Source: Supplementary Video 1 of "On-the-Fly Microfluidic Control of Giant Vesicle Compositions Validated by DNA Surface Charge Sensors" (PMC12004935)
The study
The authors build a chip meant to vary the lipid make-up of giant unilamellar vesicles (GUVs, cell-sized artificial membranes) during production, and a fluorescent DNA probe of membrane surface charge. No living cells are used.

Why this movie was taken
It is a demonstration of the chip, based on octanol-assisted liposome assembly (OLA). Inputs are an inner aqueous phase, two lipid-in-octanol phases (Lipid A, Lipid B) and an outer aqueous phase. The lipid phases meet at a Y junction just before the vesicle formation junction; their flows are set by applied pressures. In the main text Lipid A is DOPC with green NBD-PE and Lipid B is DOPC with red Liss Rhod-PE; the figure caption swaps these, but the opening frame labels Lipid A in green. That frame also labels "OLA GUVs". The last frame is an unlabelled orange view; its content is not stated. The movie seems to join several clips. Device camera: 10× magnification. No clock or scale bar is visible in the two frames seen; real timing is unknown.

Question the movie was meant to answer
What happens to the lipid phases at the junction, and to the vesicles formed, when the relative flows of Lipid A and Lipid B are changed?

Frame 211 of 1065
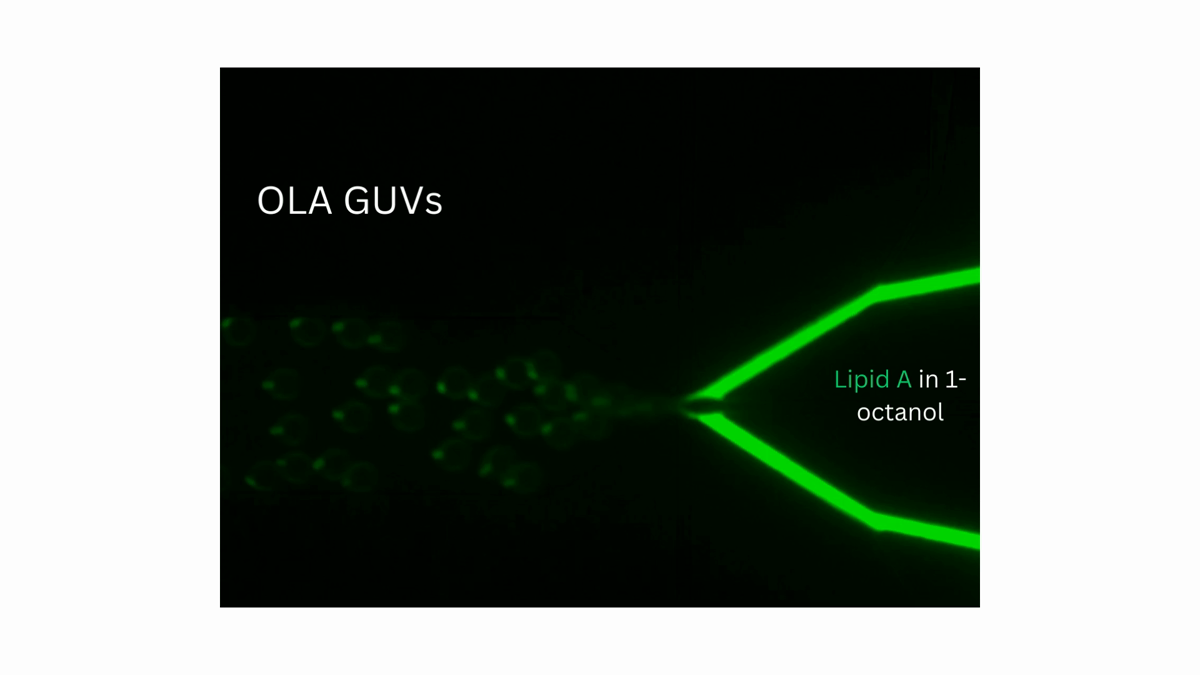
This chip makes cell-sized membranes with no cell machinery. In octanol-assisted assembly, lipid-laden octanol wraps an inner aqueous stream, and outer aqueous flow pinches the jet into double-emulsion droplets. Lipids line both octanol-water interfaces. From other OLA work, the octanol then dewets into a side pocket, bringing the two monolayers together as a bilayer, and the pocket detaches within seconds to minutes to leave a GUV (PMC4735860, PMC7322398). With premixed lipids, OLA membranes kept the composition of the octanol (PMC7322398), so here each should inherit the mix reaching the junction when it forms.

The opening cards say Lipid A and Lipid B are mixed at the point of vesicle formation, and name this clip the Lipid A channel. It therefore probably reports only where Lipid A's dye is (NBD-PE in the main text). Lipid A fills both octanol arms, but the arms are at the display's ceiling, so this view cannot exclude or measure Lipid B beside it. Production is running, because similar-sized vesicles fan out from the junction. Most have a faint rim and one bright cap leading downstream, probably the octanol pocket with excess labelled lipid. Dewetting thus appears under way within the first part of the channel. The dim rims fit a thin lipid film, though this frame cannot prove unilamellarity.

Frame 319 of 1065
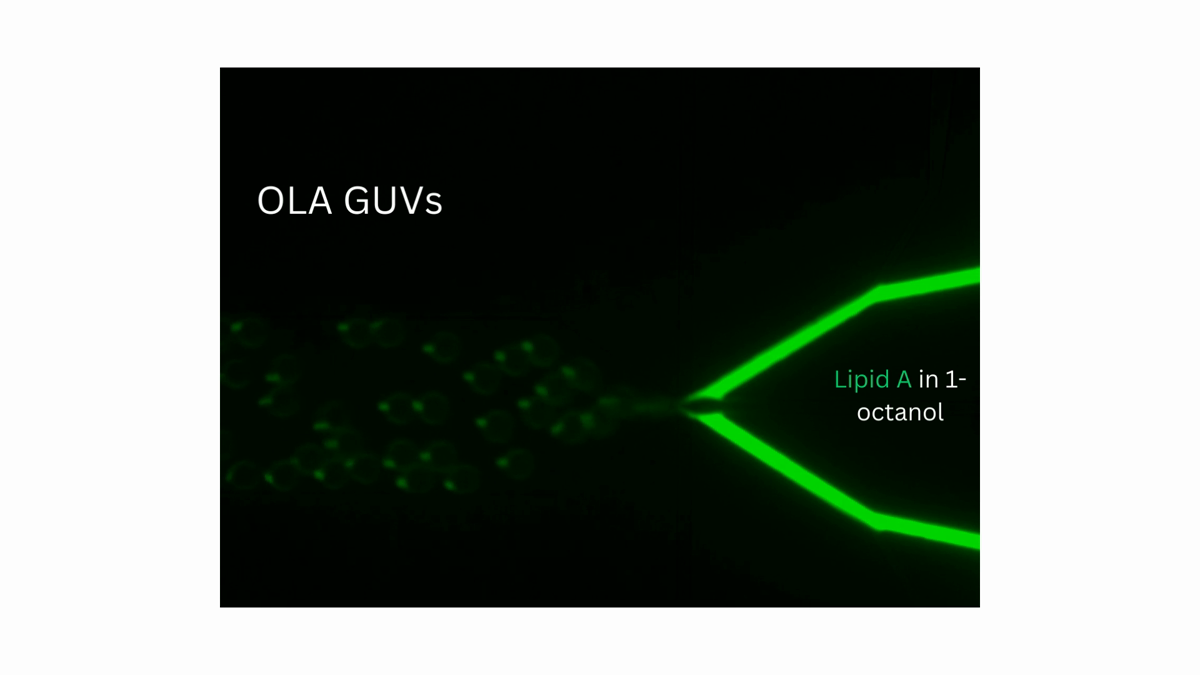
The chip is in steady production, and Lipid A keeps reaching the junction through both octanol arms. Its signal there does not drift, but the arms are at the display's ceiling, so a modest change in lipid ratio could pass unseen; the steadier evidence is the vesicles. They drift downstream about half their own diameter every two frames, and their number, speed and cap brightness stay nearly constant while new ones replace those carried away. Production works out at roughly one vesicle every two to three frames. This makes a useful baseline for judging a later change in flow.

Nearly every vesicle still carries one bright cap on its downstream side, including those farthest from the junction, where the caps are only slightly smaller and dimmer. The octanol has therefore probably gathered into a pocket soon after pinch-off and stays attached across this field. In other OLA work, pockets detach later, seconds to minutes after formation (PMC7322398). The slight fading could be shrinkage, but uneven illumination or focus would do the same. The shared orientation is probably set by pinch-off or by the surrounding flow; these views cannot separate the two.

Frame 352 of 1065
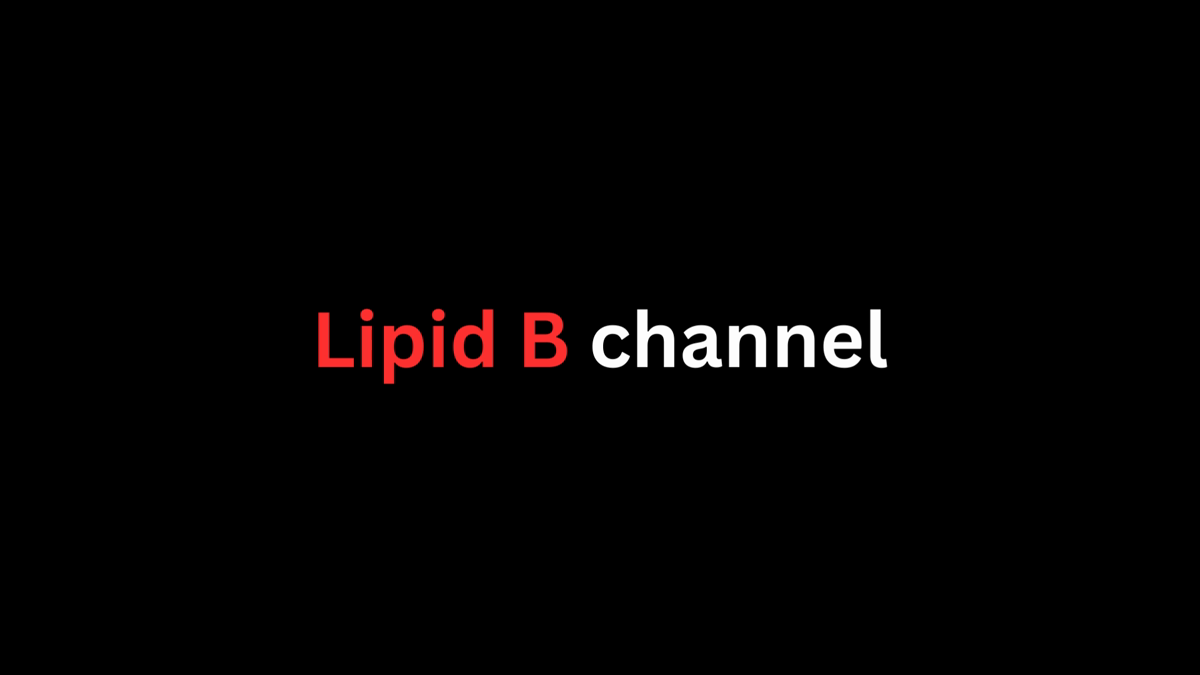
The chip went on making vesicles until this clip ended, with Lipid A still filling both octanol arms and no sign that production was disturbed. New vesicles left the junction in loose clusters and spread downstream at an unchanged speed. Individual vesicles can be followed as they drift, and most keep their bright leading cap. This supports the view that the octanol pocket, if that is what the cap is, stays attached across this stretch.

The current frame is a title card for the "Lipid B channel", the counterpart of the "Lipid A channel" card before the first clip, so it says nothing about the vesicles themselves. Since the opening card says both lipids are mixed as vesicles form, "channel" most likely means the fluorescence channel of each lipid's dye. The clip just ended then shows where Lipid A is present, not that Lipid B was absent. Lipid B's position in the arms and its signal in the caps should show whether the two lipids share the supply, provided both clips were taken at the same flow settings.

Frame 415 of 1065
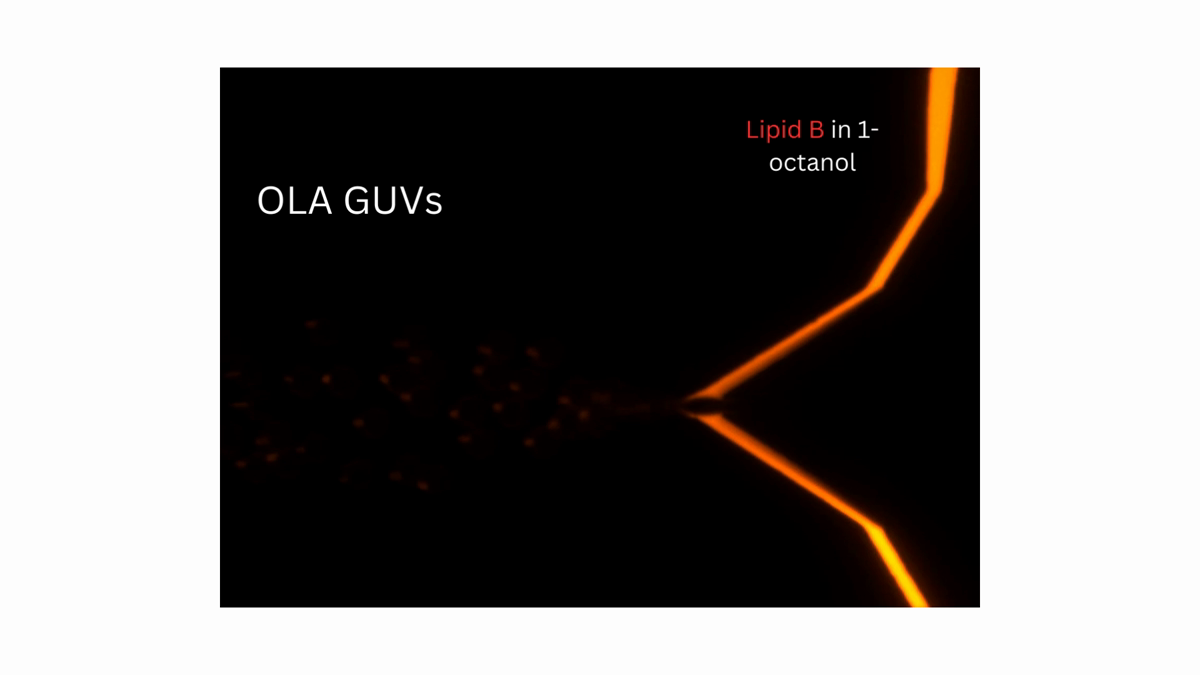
Lipid B reaches the vesicles by its own branches and then shares the arms with Lipid A. Its dye (Liss Rhod-PE in the main text) arrives through the outer pair of branches, which lie farther from the inner aqueous stream; Lipid A's dye came through the inner pair. Where the routes join at the bend, the Rhod-PE signal drops and narrows to a band along the outer wall. Lipid A's band lay farther to the inner side at this place. This is what two octanol streams flowing side by side without turbulence would do. Toward the junction the Lipid B band widens inward, by about a third, but stays weaker on the inner side. The lipids therefore probably intermix by diffusion along the arm, incompletely before vesicle formation.

The vesicles are organised as before: very faint rims, each with a brighter cap on the downstream side. They move at the speed seen in the Lipid A clip, which suggests the same flow settings. A second dye marking the same structure strengthens the case that the cap is an octanol pocket holding excess lipid. Brightness cannot be compared between the dyes, and no change of flow is visible yet.

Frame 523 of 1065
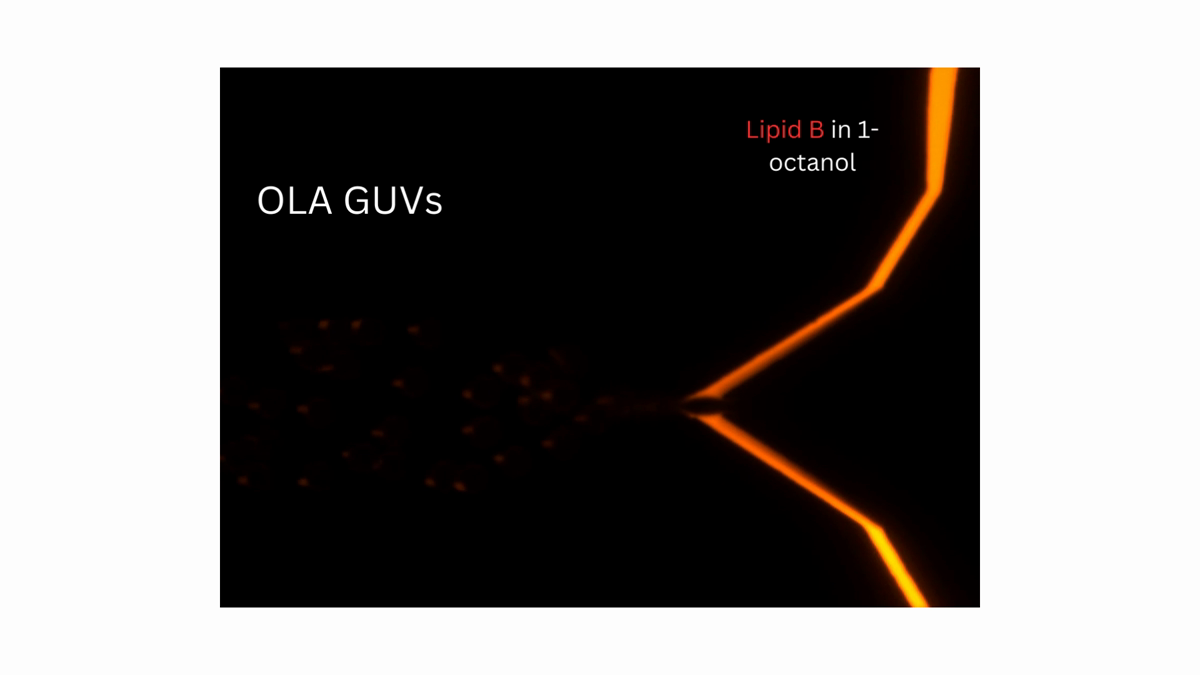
The chip holds a steady lipid ratio as well as steady production. Where two streams run side by side, the position of the boundary between them reports their relative flow. The inner edge of the Lipid B band just after the bend barely moves, by far less than a hundredth of the arm's width, so no flow shift was made here. Along each arm the Rhod-PE signal is strongest in the outer feeding branch, drops where the second route joins, and falls further as the band spreads toward the junction. Because both arms do this and the band changes width at the same place, stream sharing and lateral mixing explain it better than uneven illumination.

New vesicles keep replacing those carried downstream, at about the same number and speed as in the Lipid A clip. They sometimes leave as a tight group, which passes before the stream thins again. This probably reflects crowding and slight flow unevenness after pinch-off, since the capped vesicles stay similar in size and their brightness shows no lasting trend in time. Caps persist across the field, so the octanol pockets, if that is what they are, still show no clear release. This is a steady Lipid B baseline; it does not yet show that composition can be tuned.

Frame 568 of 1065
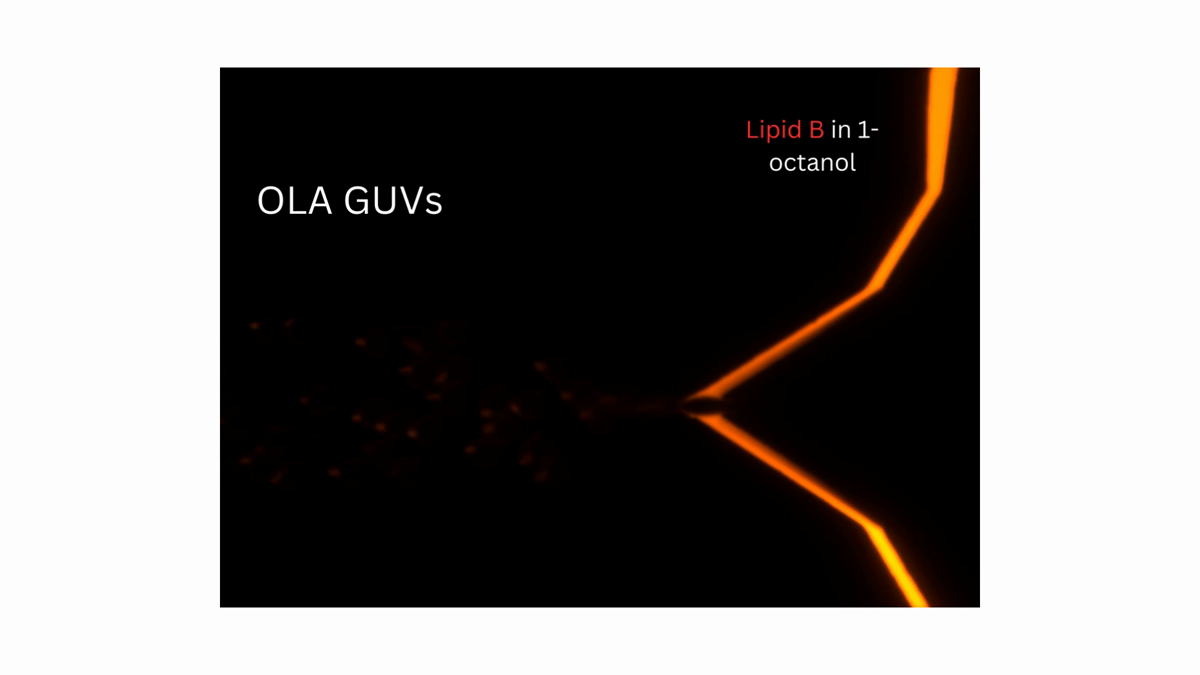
The chip did not visibly change its lipid mix over this interval. Both arms held the same Rhod-PE signal to the junction, so Lipid B supply stayed steady and the flow-ratio test has still not appeared in this clip.

Vesicle production also continued. Just past the junction the newly formed vesicles merge into a faint streak, then become separate as they fan out. The exit channel probably widens here, slowing the flow and letting crowded vesicles spread until its walls confine them. Tight groups appeared near the start of the fan more than once and then loosened downstream, which supports crowding and uneven flow rather than a change in vesicle formation.

The caps, probably octanol pockets, remain across the field with no clear shedding. Some bright spots seem to lack a rim, but rim signal is so close to background that these cannot be called released pockets.

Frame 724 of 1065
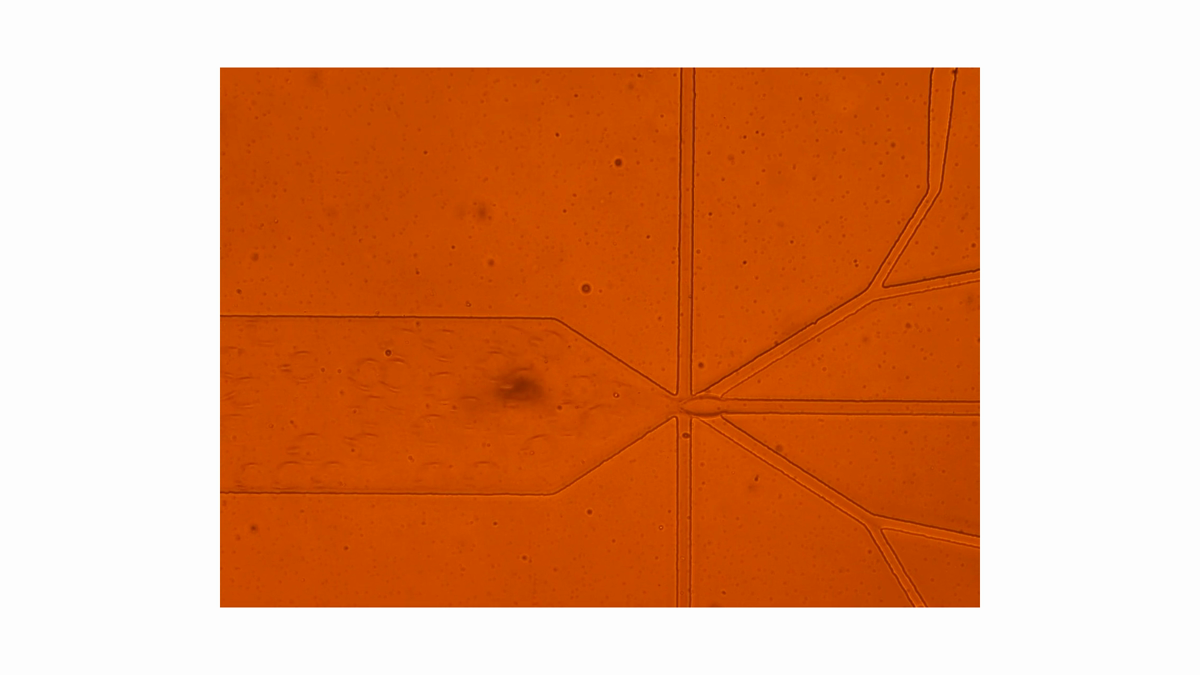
The junction's full plumbing is now visible in brightfield, and it explains how one vesicle can draw on two lipid supplies. Each octanol arm is fed by two branches joining at a Y. The outer branch matches the one that carried Rhod-PE, and the inner branch the one that carried Lipid A's dye. The walls show that the Lipid B band, just past the Y, was confined to the outer side of the arm and reached across most of it only near the junction. Both lipids therefore arrive at the same vesicle-forming point, still partly side by side, if the clips share one setting.

The inner aqueous stream ends in a lens-shaped tip where the two octanol arms meet it, and the outer aqueous channels join from both sides just downstream, where they can pinch off the jet. Faint round outlines in the widening exit confirm vesicles beyond the junction, about a seventh of the exit channel's width across, with rims of low contrast as expected for thin films between watery solutions. The title card says that octanol dewets after the lipids are mixed, leaving a bilayer with a side pocket. That supports the reading of the caps, though pockets are not clearly resolved here. A flow shift has still not been shown.

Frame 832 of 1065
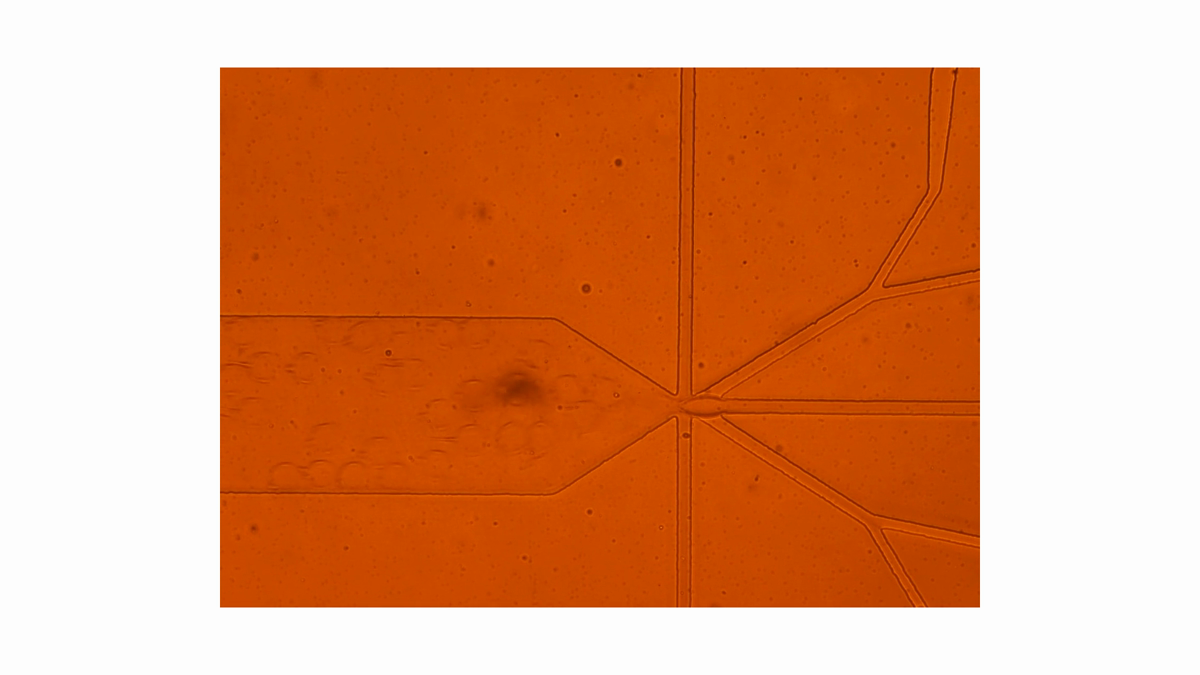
The chip kept making vesicles at a stable junction. The lens-shaped tip where the inner aqueous stream meets octanol held its shape and position, so the balance among inner, lipid and outer flows probably stayed steady too. Round outlines of similar size kept changing arrangement in the exit channel as vesicles moved through. They gathered in some places and thinned in others, including a row along one wall now, with no lasting trend in number or size.

This view cannot show whether the lipid mix changed. Both lipids are dissolved in octanol, so two streams meeting at the Y would differ little in refractive index, and no boundary is visible in the shared arms. An opposite adjustment of Lipid A and Lipid B that kept total octanol flow constant could pass unseen.

Vesicle edges show best along their sides, probably because motion smears the leading and trailing ends, where a pocket would sit. The lack of clear caps is therefore not evidence of pocket release.

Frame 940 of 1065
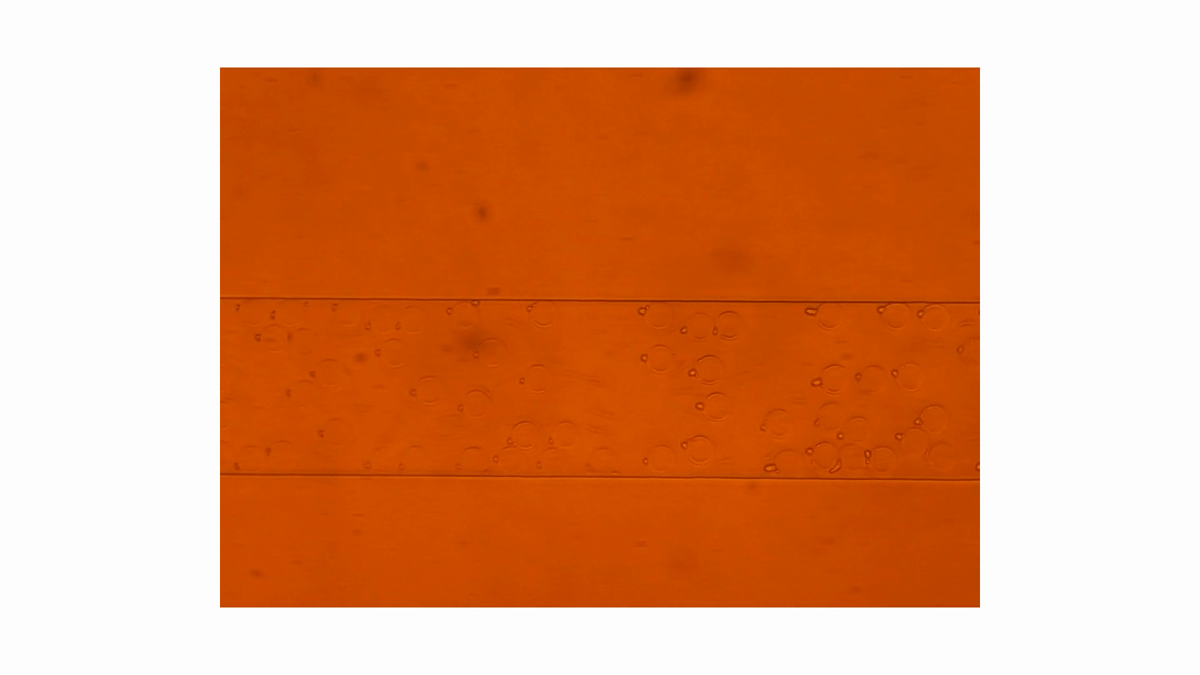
The octanol is drawing back into side pockets, and several stages of this dewetting appear as the view leaves the junction and follows the vesicles. While it sweeps back and forth past the junction, a few vesicles come out sharp: just downstream they have smooth round rims with at most a thickened edge and no distinct droplet. Farther along, around frames 885 to 901, many carry tapered or lobed octanol on the downstream face, some of it spread along the rim. By now most pockets are compact, high-contrast droplets joined to the rim, though a few remain elongated or double. These are different vesicles at successive places, so the sequence is inferred rather than followed in one vesicle; focus also changes near the junction.

The droplets match the lipid-rich caps seen in fluorescence and are what octanol, more refractive than water, should look like. The view now moves roughly with the flow, which explains why motion hid them near the junction. Interfacial tension probably drives the retraction, since gathering octanol and bringing the two monolayers together lowers interfacial energy (PMC4735860). Most pockets still touch their vesicles, so separation appears incomplete, and no detachment is seen. Lipid composition remains untested here.

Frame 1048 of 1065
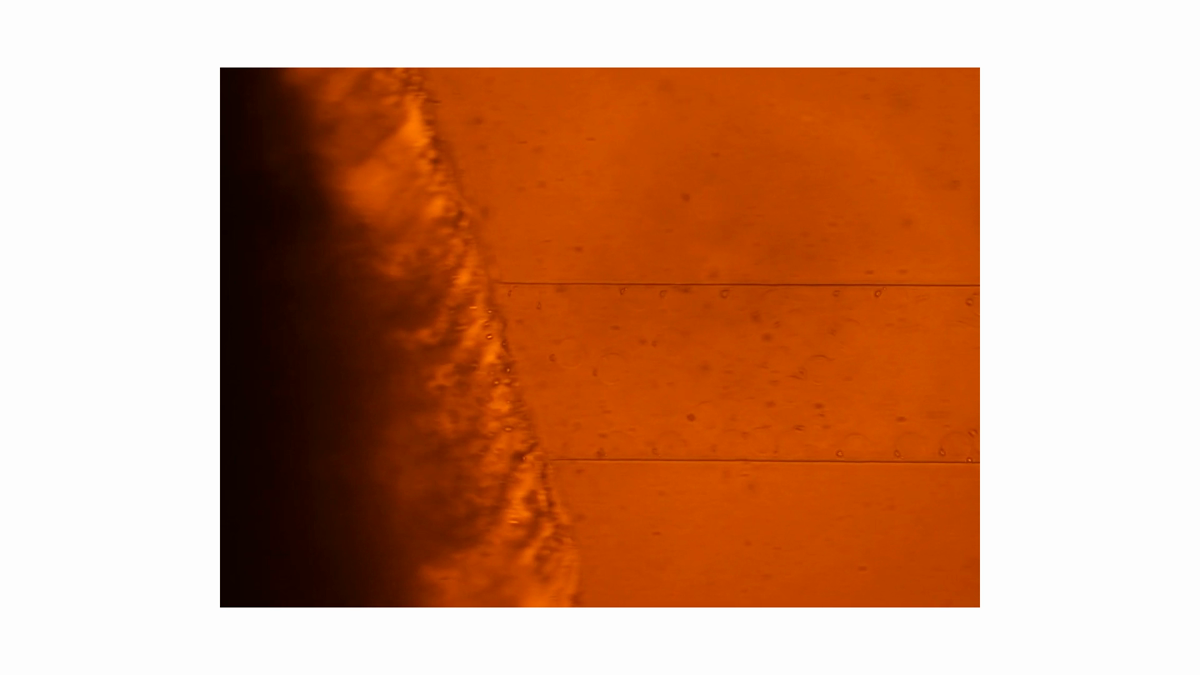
The vesicles are now reaching the end of the production line, many with pockets still attached. The exit channel keeps a constant width, then its walls stop at a rough, dark boundary, probably the punched edge of the outlet well. Near the mouth, many small round droplets still have a faint arc of rim behind them, so most have not clearly separated. Rims are fainter than upstream, and some droplets show none, but low contrast could explain that.

Along the walls a second kind of droplet appears on the way. Several vesicles that already carry a leading pocket are accompanied by another droplet pressed to the wall near their trailing side, as at frames 999 to 1009. These keep pace with the vesicles while marks fixed to the chip slide past, so they are mobile, probably octanol. They could be pockets already released, small satellites made at pinch-off, or second pockets still attached; no detachment is seen. In contrast, dull rimless specks that stay with the chip, inside and outside the channel, are not octanol in the stream.

So vesicles with pockets survive transport. In other OLA work too, fast flow can bring them to the outlet with octanol still attached (PMC7322398). There is no dye signal here and no flow shift, so composition tuning remains undemonstrated.

